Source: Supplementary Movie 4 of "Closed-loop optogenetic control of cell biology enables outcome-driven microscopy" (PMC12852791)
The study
The authors built a microscope platform that segments a cell in each new image and uses its position to decide where to shine blue light next. In the migration experiments, HT1080 cells stably express an optogenetic construct in which blue light recruits TIAM1, an activator of RAC1, to the plasma membrane. The controller lights the part of the cell closest to the next point on a preset path.

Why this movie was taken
To try this in a crowded setting. One HT1080-TIAM cell (magenta, fluorescence of the construct) is assigned a circular path among wild-type HT1080 cells that lack the construct (grey only). Blue marks the region lit by the LED; the white dashed line is the desired path. Single panel, grey transmitted-light image with overlays. Cells are on fibronectin, with thymidine to prevent division. Migration experiments were imaged every 60 s; the printed clock (h:min) runs from 00:00 to 05:20 h. Scale bar 10 µm.

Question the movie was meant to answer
How do the illuminated cell and the surrounding cells move, and what shapes do they take, during the experiment?

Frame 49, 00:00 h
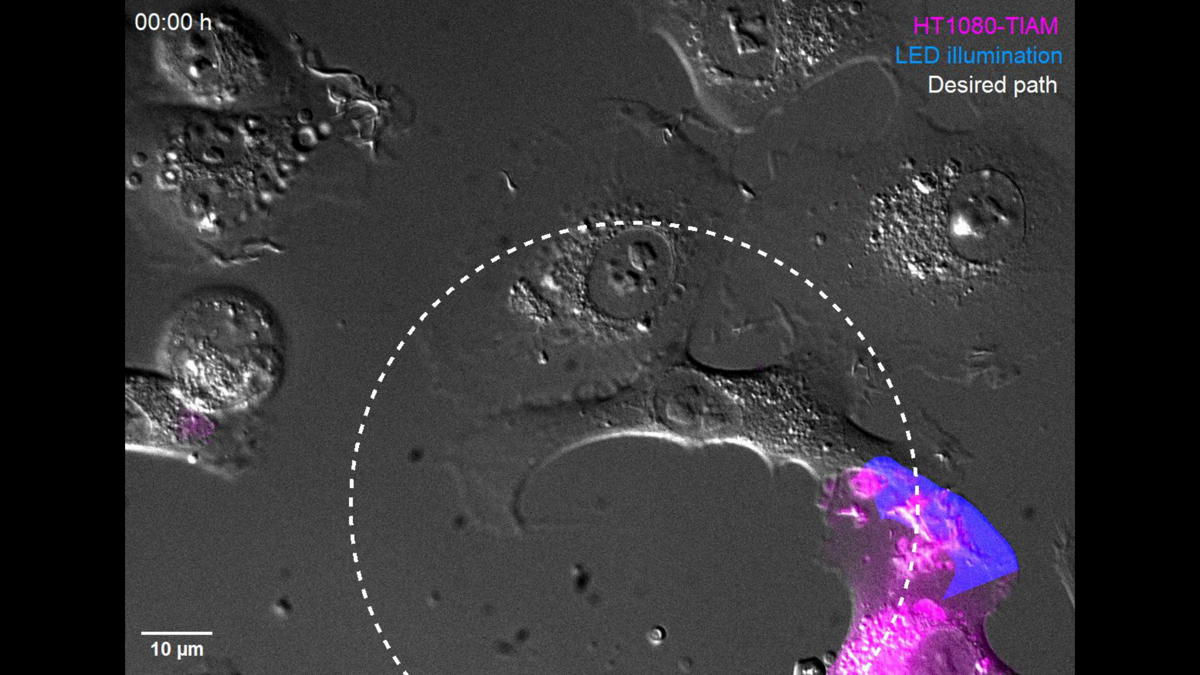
HT1080 fibrosarcoma cells crawl as single mesenchymal cells. At the front, active RAC1 drives WAVE- and Arp2/3-dependent actin branching that pushes out a lamellipodium. Integrins grip the fibronectin, and myosin contraction pulls the body and rear along. Here blue light brings the activator TIAM1 to the membrane, so the controller can choose where RAC1 is switched on and, in principle, which end becomes the front. The wild-type neighbours lack the construct, so any response they make should come from contact, crowding or their own motility. The experiment asks whether local RAC1 activation can steer a cell when others occupy its route.

At the start, the HT1080-TIAM cell already extends a broad, flat region away from its granular, nucleus-containing body, and the light falls on the far margin of that region. The construct signal is stronger over the body and in patches near the front, which may reflect cell thickness or ruffles as much as recruitment. Three wild-type cells lie along the route. Just ahead, an elongated neighbour almost touches or meets this front; its smooth concave edge suggests tension between anchored ends. Farther along the arc, an inner wild-type cell has its nucleus just inside the path. A thinly spread cell lies outside the circle, its nucleus about 28 µm from the path. One frame cannot show whether light has yet caused any protrusion.

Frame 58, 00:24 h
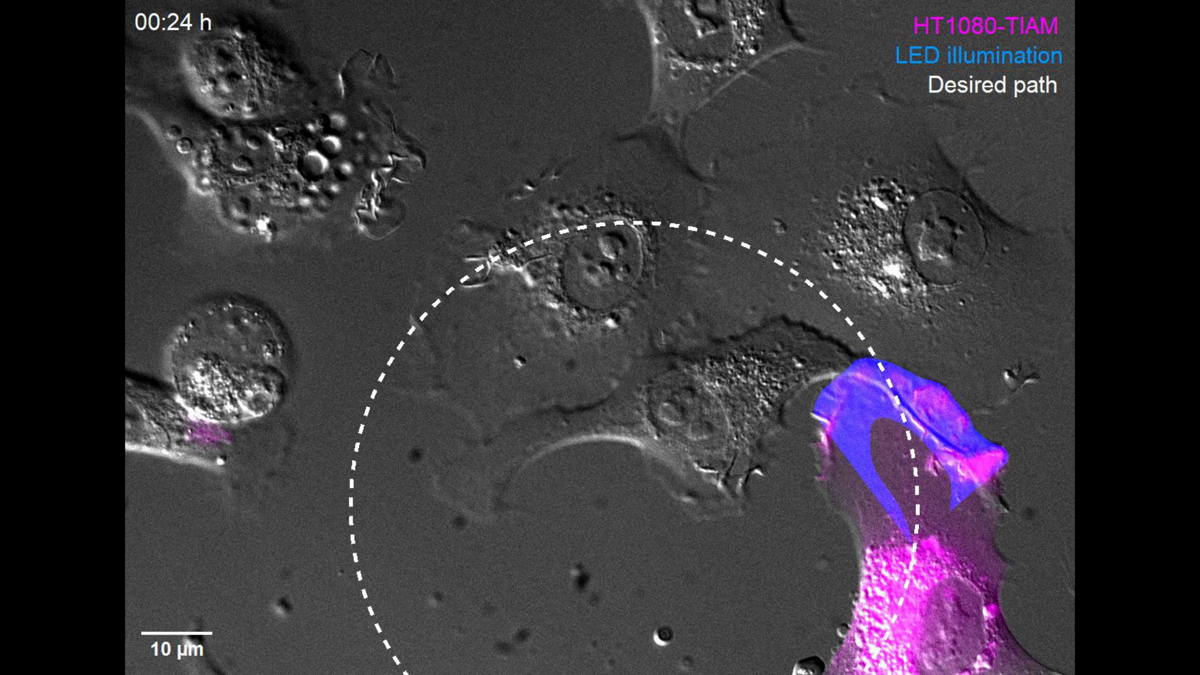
The HT1080-TIAM cell is now crawling along its route rather than only extending a front. Its leading margin advances about 14 µm in 24 min, while the nucleus and granular cytoplasm follow by roughly half that distance, leaving a long, thin lamella between them. The construct-rich bands that repeatedly fold and shift at the lit front look like ruffles, as expected if recruited TIAM1 keeps RAC1 driving branched actin. The outer corner of the front withdraws as the advance turns along the path. This fits steering, but the cell already pointed this way, so its own persistence may contribute.

The wild-type neighbour does not stop it. That cell's near end becomes a curved edge that seems to continue across the lit front, suggesting the two cells overlap, though which lies on top is unclear. Meanwhile it grows a ruffling protrusion into the open space inside the circle, perhaps repolarising after contact, or through its own motility.

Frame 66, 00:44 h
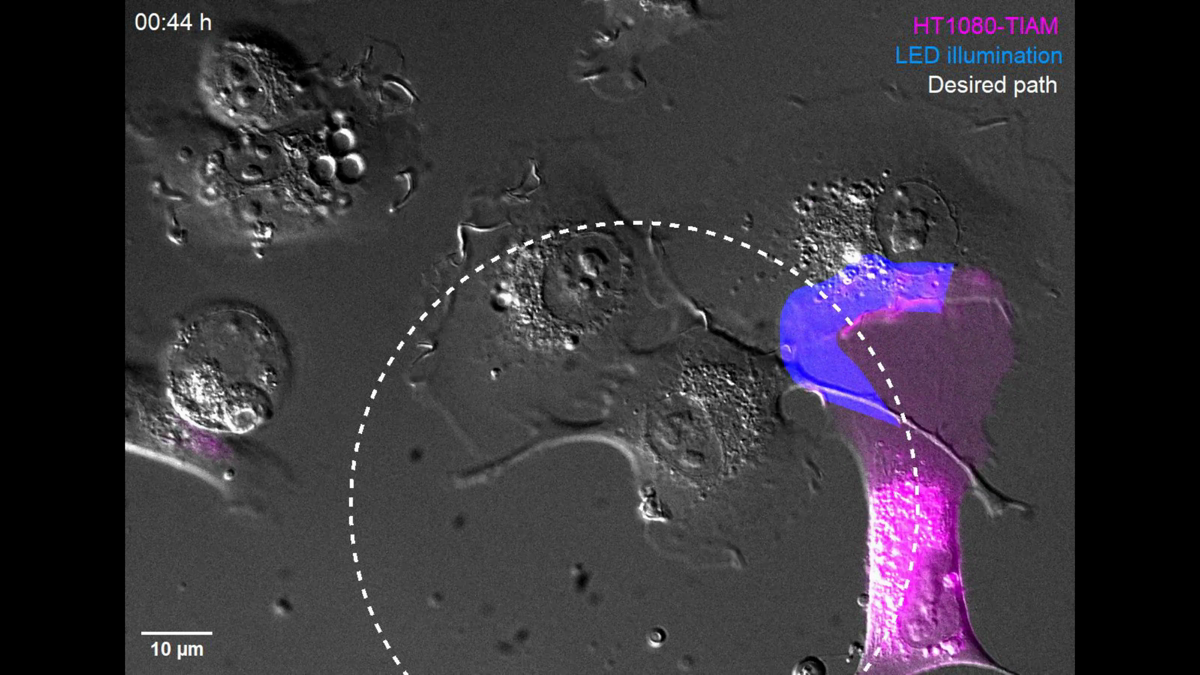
The HT1080-TIAM cell is polarising strongly: its front pushes on about 14 µm in 20 min, while its nucleus follows only about 4 µm. The lamella fans out and the body narrows into a taut column, probably because branched actin drives the front faster than contraction brings up an adherent rear. Steering is still incomplete. The light shifts toward the path side, where the margin extends inward, but the outer half also advanced and stays spread well outside the circle after losing light. Earlier local activity, slow adhesion turnover or the cell's own persistence could sustain it.

The lamella now overlaps the thinly spread cell, whose granules remain distinct within the lit area, so contact has not stopped protrusion. That cell's nucleus shifts roughly 5 µm, too little to distinguish pushing from its own crawling. The cord crossing the TIAM cell tightens but stays near its original position, suggesting an anchored wild-type edge, though its owner is uncertain. The elongated neighbour extends its inward-facing lamella further.

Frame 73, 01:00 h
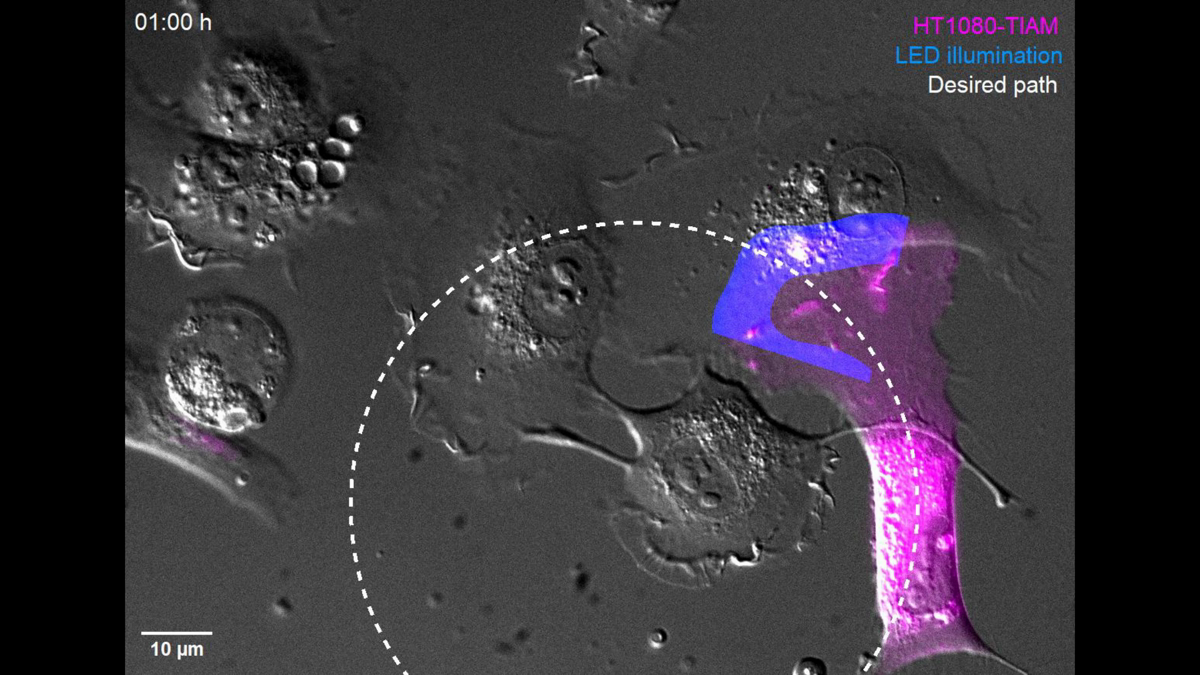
The HT1080-TIAM cell is turning with the path. Its inner front corner advances about 9 µm under the light while the unlit outer margin, still spread wide at 00:44, withdraws about 8 µm. Recruited TIAM1 probably favours branched actin and new adhesions on the inner side, while the outer side loses support. Construct-rich ruffles keep forming and folding there. The granular cytoplasm and nucleus follow by roughly 5–8 µm, so contraction is now moving the body up.

The elongated wild-type neighbour has drawn its edge back from the TIAM lamella, opening a gap between them. The cord swings with this edge and joins it, so it is most likely this cell's own anchored tail. Its opposite arm also shortens as a broad ruffling lamella spreads into the circle, which suggests repolarisation, possibly contact-driven.

The thinly spread cell's nucleus moves about 9 µm, partly along the route. Ruffles on that side favour active crawling, but pushing remains possible.

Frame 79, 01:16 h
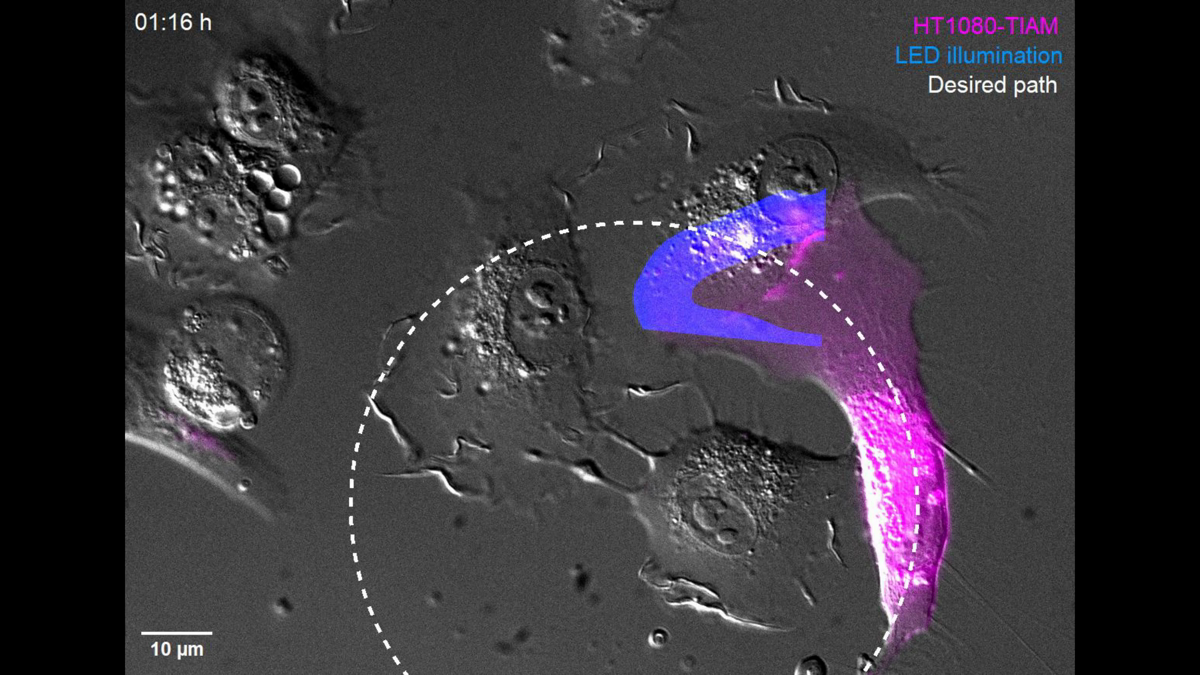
The HT1080-TIAM cell continues its turn by moving its rear as well as its front. The lit inner tip advances about 11 µm in 16 min, while the unlit outer margin withdraws by up to about 10 µm and becomes a smooth, concave-edged side. Construct-rich ruffles remain on the lit side, consistent with local RAC1 activity. The broad rear narrows to a tapered tail trailing thin retraction fibres, so rear adhesions are probably releasing under myosin contraction. The body now bends along the route, with its granular cytoplasm still lagging the front.

The thinly spread cell's nucleus travels about 9 µm in the same direction. Ruffles along its free margins and spiky fibres behind it strengthen the case for active crawling, although the overlapping TIAM front could still add a push.

The elongated neighbour's nucleus moves about 6 µm behind its spreading lamella, passing the TIAM cell in the opposite direction, toward that cell's rear. Its arms on the far side, toward the inner wild-type cell, thin into strands. It has probably repolarised, but it crawls alongside the TIAM cell rather than away from it, and its tail still appears to cross that cell's body. The inner cell's nucleus moves about 4 µm along the inside of the path.

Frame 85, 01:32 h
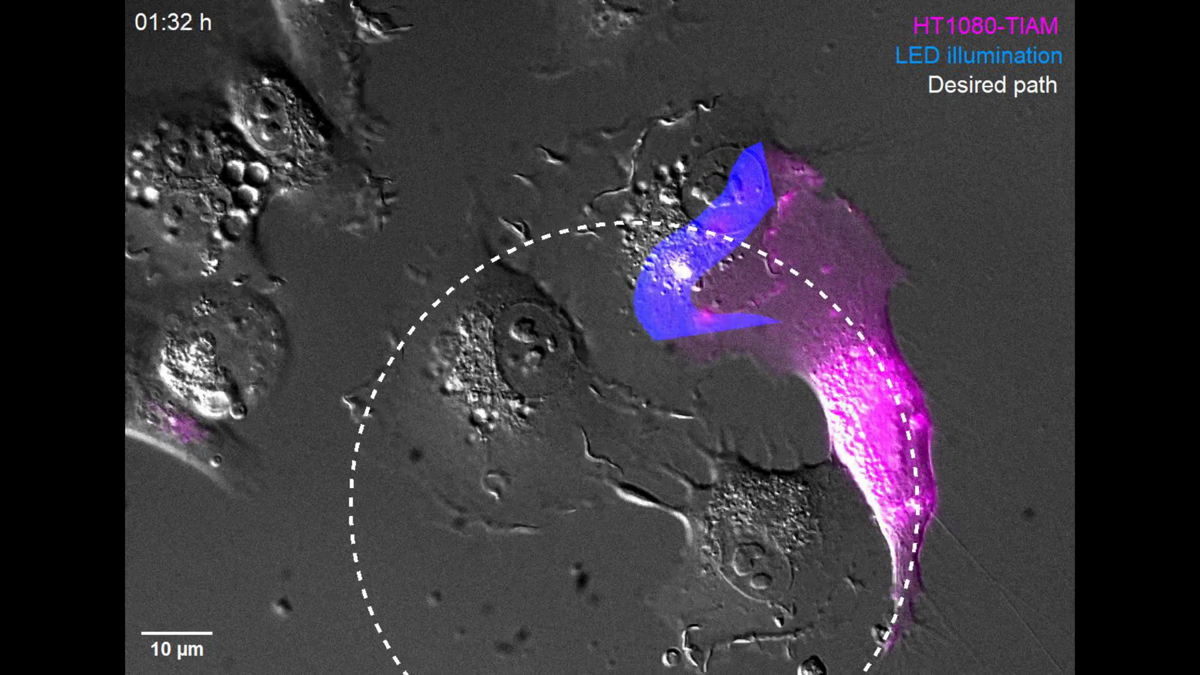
The HT1080-TIAM cell pauses at its front while its body catches up. The inward-facing tip makes almost no net progress in 16 min, but the granular cytoplasm moves up about 7 µm and the broad rear thins into a narrow tail, still held near its old site. Contraction is probably bringing the body forward before the rear adhesions release.

Protrusion is redistributed rather than absent: the outer front corner, close to the light's end, advances roughly 10 µm outside the path with construct-rich ruffles. This suggests RAC1 activity there too. Competition between two protruding corners or resistance from the overlapped cell could explain the stalled tip.

That wild-type cell's nucleus travels about 11 µm along the route. Its trailing lamella persists until 01:28, then disappears as the nucleus moves ahead, consistent with rear release during its own crawling. The TIAM corner occupies part of the vacated space.

The elongated neighbour's old tail across the TIAM cell is gone by 01:20, so its anchorage there has probably given way. Its nucleus then moves about 8 µm toward the TIAM rear, while strands still tether its other side to the inner wild-type cell.

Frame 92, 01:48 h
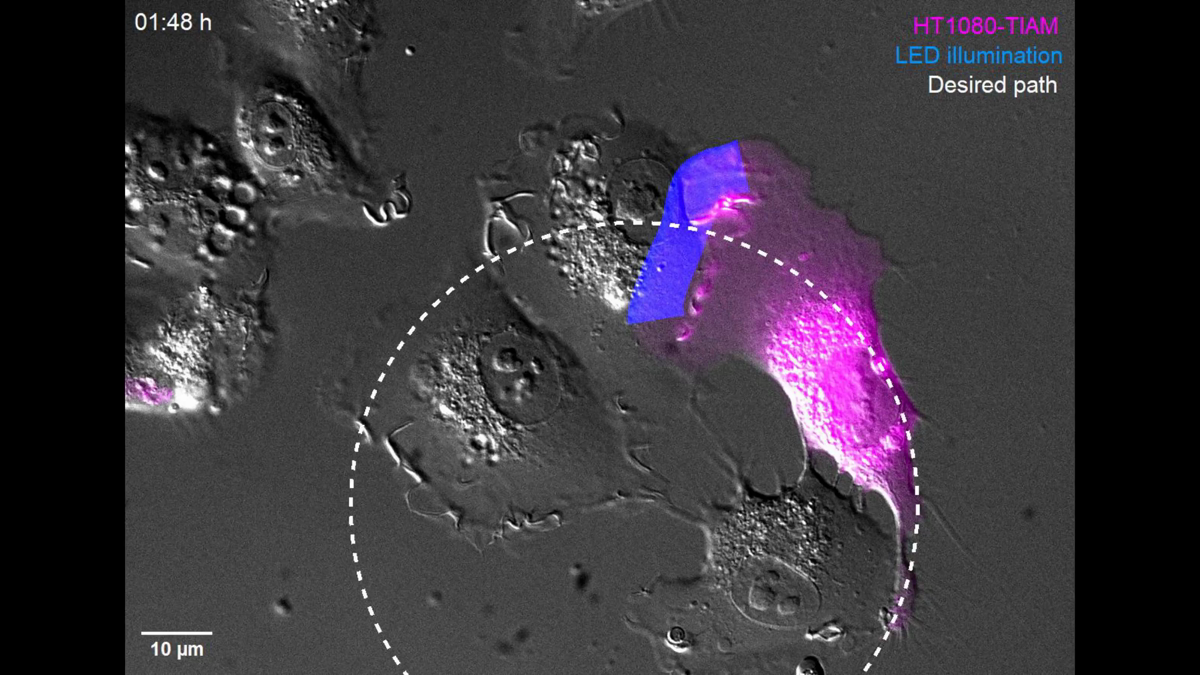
The HT1080-TIAM cell is merging its two protruding corners into one broad front that faces along the path. The inner tip again makes little net progress, but the outer corner and the recessed margin beside it advance roughly 6–8 µm, straightening the front. Construct-rich ruffles gather along this lit side, strongest near the outer corner, consistent with RAC1-driven actin branching. The unlit outer side stays scalloped and withdraws only slightly. The granular cytoplasm moves up about 8 µm while the tail tip hardly shifts, so the tail stretches thinner: contraction still outpaces rear release.

The overlapped wild-type cell's nucleus moves another 11 µm along the route, behind ruffles on its leading side. The TIAM front fills space it vacates, so it seems to be following a crawling cell, though some pushing is possible.

The elongated neighbour, now a broad cell beside the TIAM tail, shifts its nucleus about 5 µm toward that tail. Short strands and scallops link it to the TIAM body, suggesting adhesion under tension. The inner wild-type cell, ahead and inside the path, moves about 4 µm the same way as the TIAM cell.

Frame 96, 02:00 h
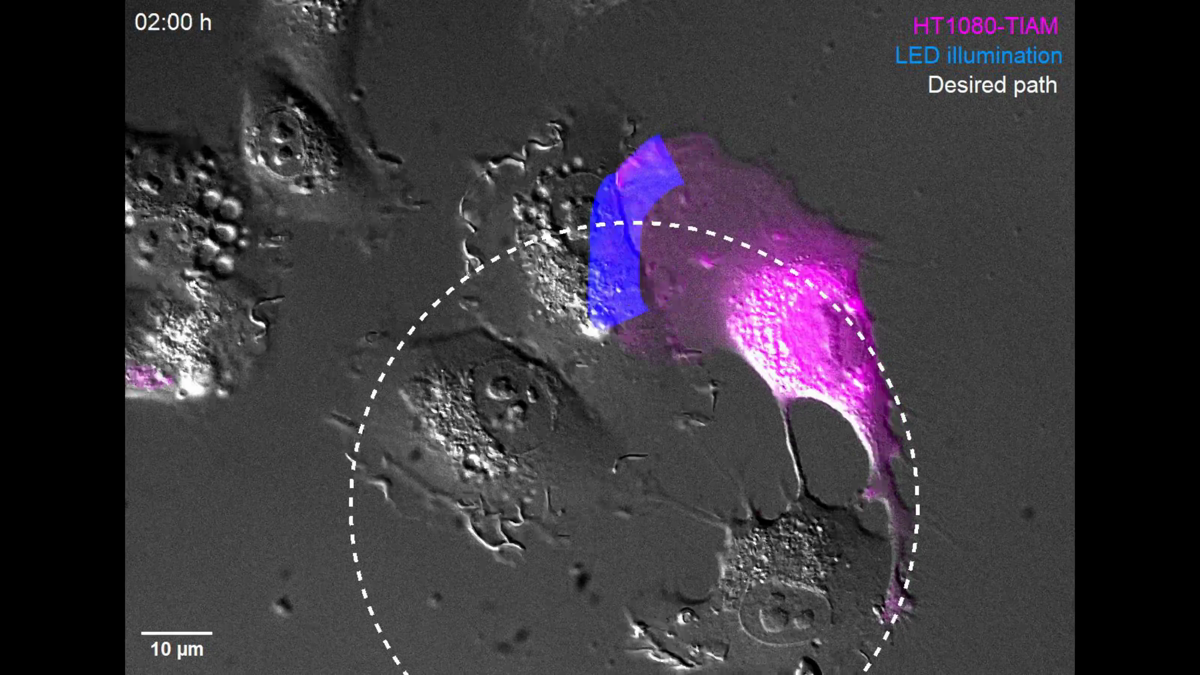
The HT1080-TIAM cell now crawls with front and body moving together along the arc. Its broad front advances roughly 5–8 µm in 12 min, including the previously stalled inner corner, and the granular cytoplasm follows by about 7 µm. Between 01:52 and 01:56 the separate construct-rich ruffles join into one long band along the lit side, then mostly disperse by 02:00. That suggests a wave of RAC1-driven actin folding across a single front, although the overlay hides its thinnest edge.

The tail tip stays put, so the rear stretches again under contraction. The several strands to the elongated neighbour give way to one taut tether about 13 µm long across a widening gap. Most contacts have probably peeled or merged as the body pulled away, while that neighbour's nucleus moves about 3 µm in the opposite direction.

The overlapped wild-type cell keeps crawling ahead behind a ruffling edge, its nucleus moving about 7 µm. The inner wild-type cell also keeps crawling, its nucleus moving about 4 µm along the inside of the path behind ruffles on its leading side.

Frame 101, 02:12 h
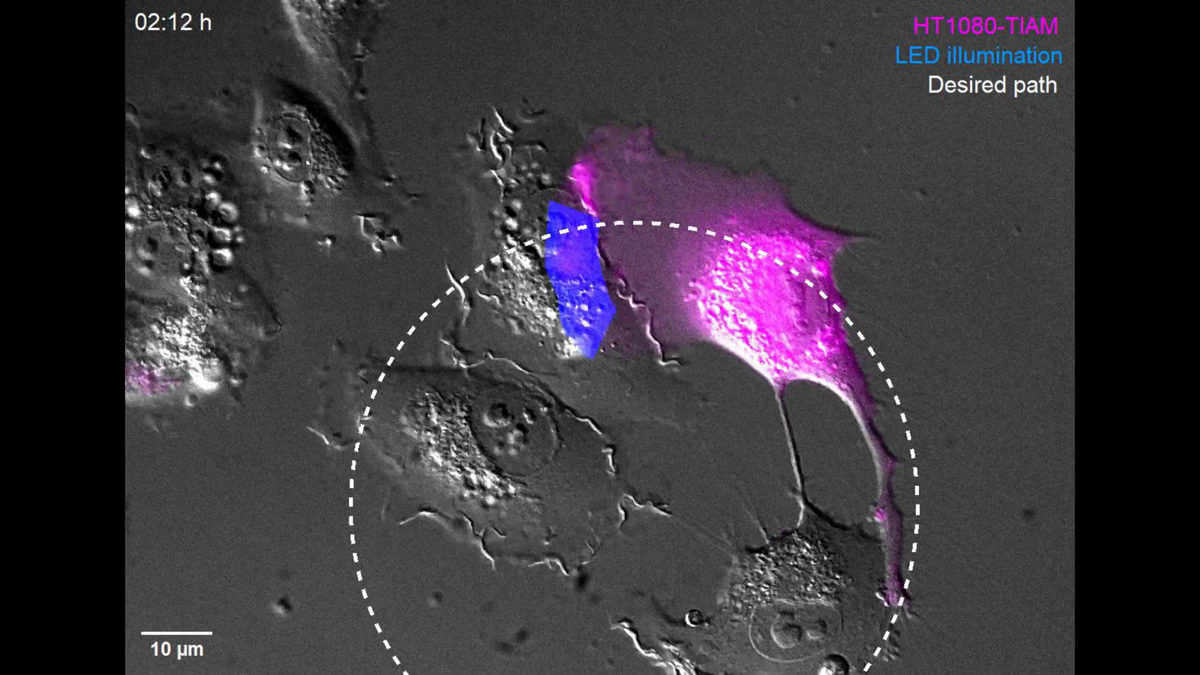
The HT1080-TIAM cell keeps travelling along the arc as a unit: its front advances about 6 µm in 12 min and its granular cytoplasm follows by a similar distance. Construct-rich ruffles appear briefly on the outer margin just beyond the light, then end up concentrated at the outer front corner. That margin gains little ground, so ruffling there is not productive outward protrusion; RAC1 activity may persist or spread beyond the lit zone. The tail thins and its tip shifts only about 2–3 µm. The tether to the elongated neighbour stretches to nearly 20 µm without breaking, showing that this link is resilient.

A wavy, construct-poor edge sweeps across the TIAM lamella and retreats by 02:12. It probably belongs to the overlapped wild-type cell, drawing in its trailing lamella as its granular cytoplasm moves about 5 µm ahead. The inner wild-type cell now ruffles on several sides while its nucleus still moves about 4 µm along the inside of the path, so it keeps crawling without a single clear front.

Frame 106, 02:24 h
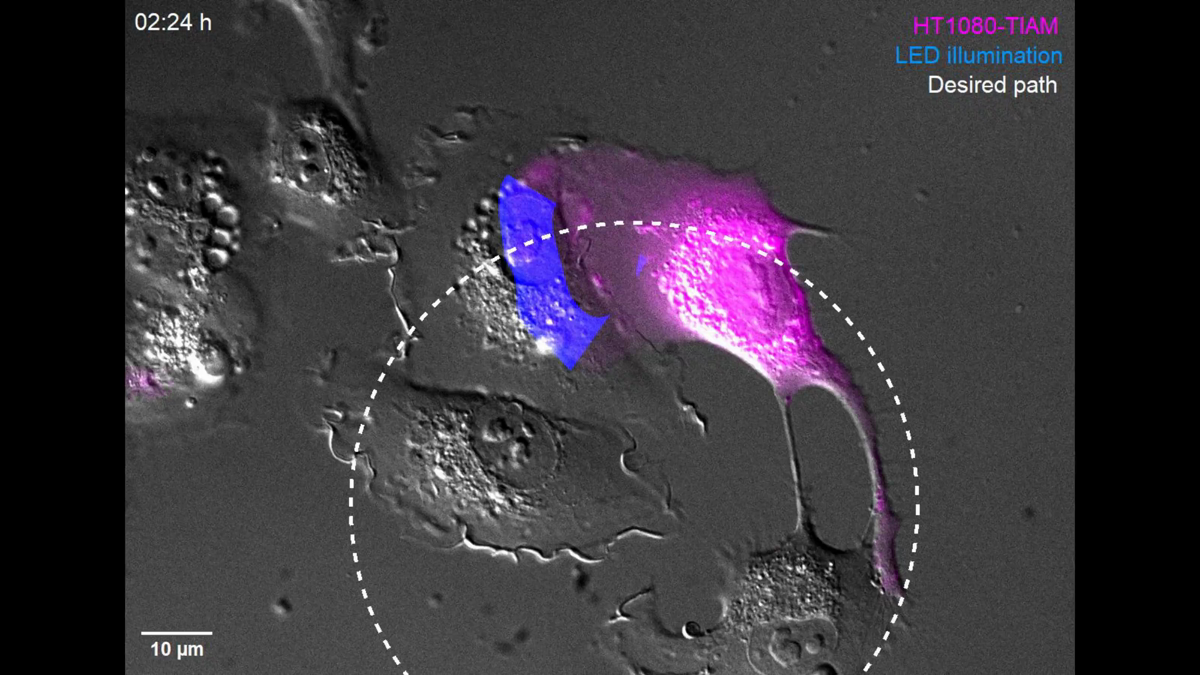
The HT1080-TIAM cell keeps turning with the arc while sharpening its polarity. The outer part of its front gains about 7 µm in 12 min, the inner corner only 2–3 µm, and the granular cytoplasm follows by about 4 µm. Construct-rich folds form a bright ruffle just behind the lit strip at 02:20, then break into faint patches, as if RAC1-driven protrusions lift and fold backward. The unlit outer margin withdraws a few µm. Its trailing corner rounds inward and leaves a thin retraction fibre, indicating local adhesion release, although the tail tip and the roughly 20 µm tether still hold.

The overlapped wild-type cell spreads a ruffled lamella well ahead as its granules move about 4 µm, so it is still crawling actively. A wavy edge again crosses the TIAM lamella and continues beyond it; if it is this cell's, its trailing lamella was not fully drawn in at 02:12.

The inner wild-type cell still ruffles, but its nucleus slows to about 2 µm as the TIAM front comes closer.

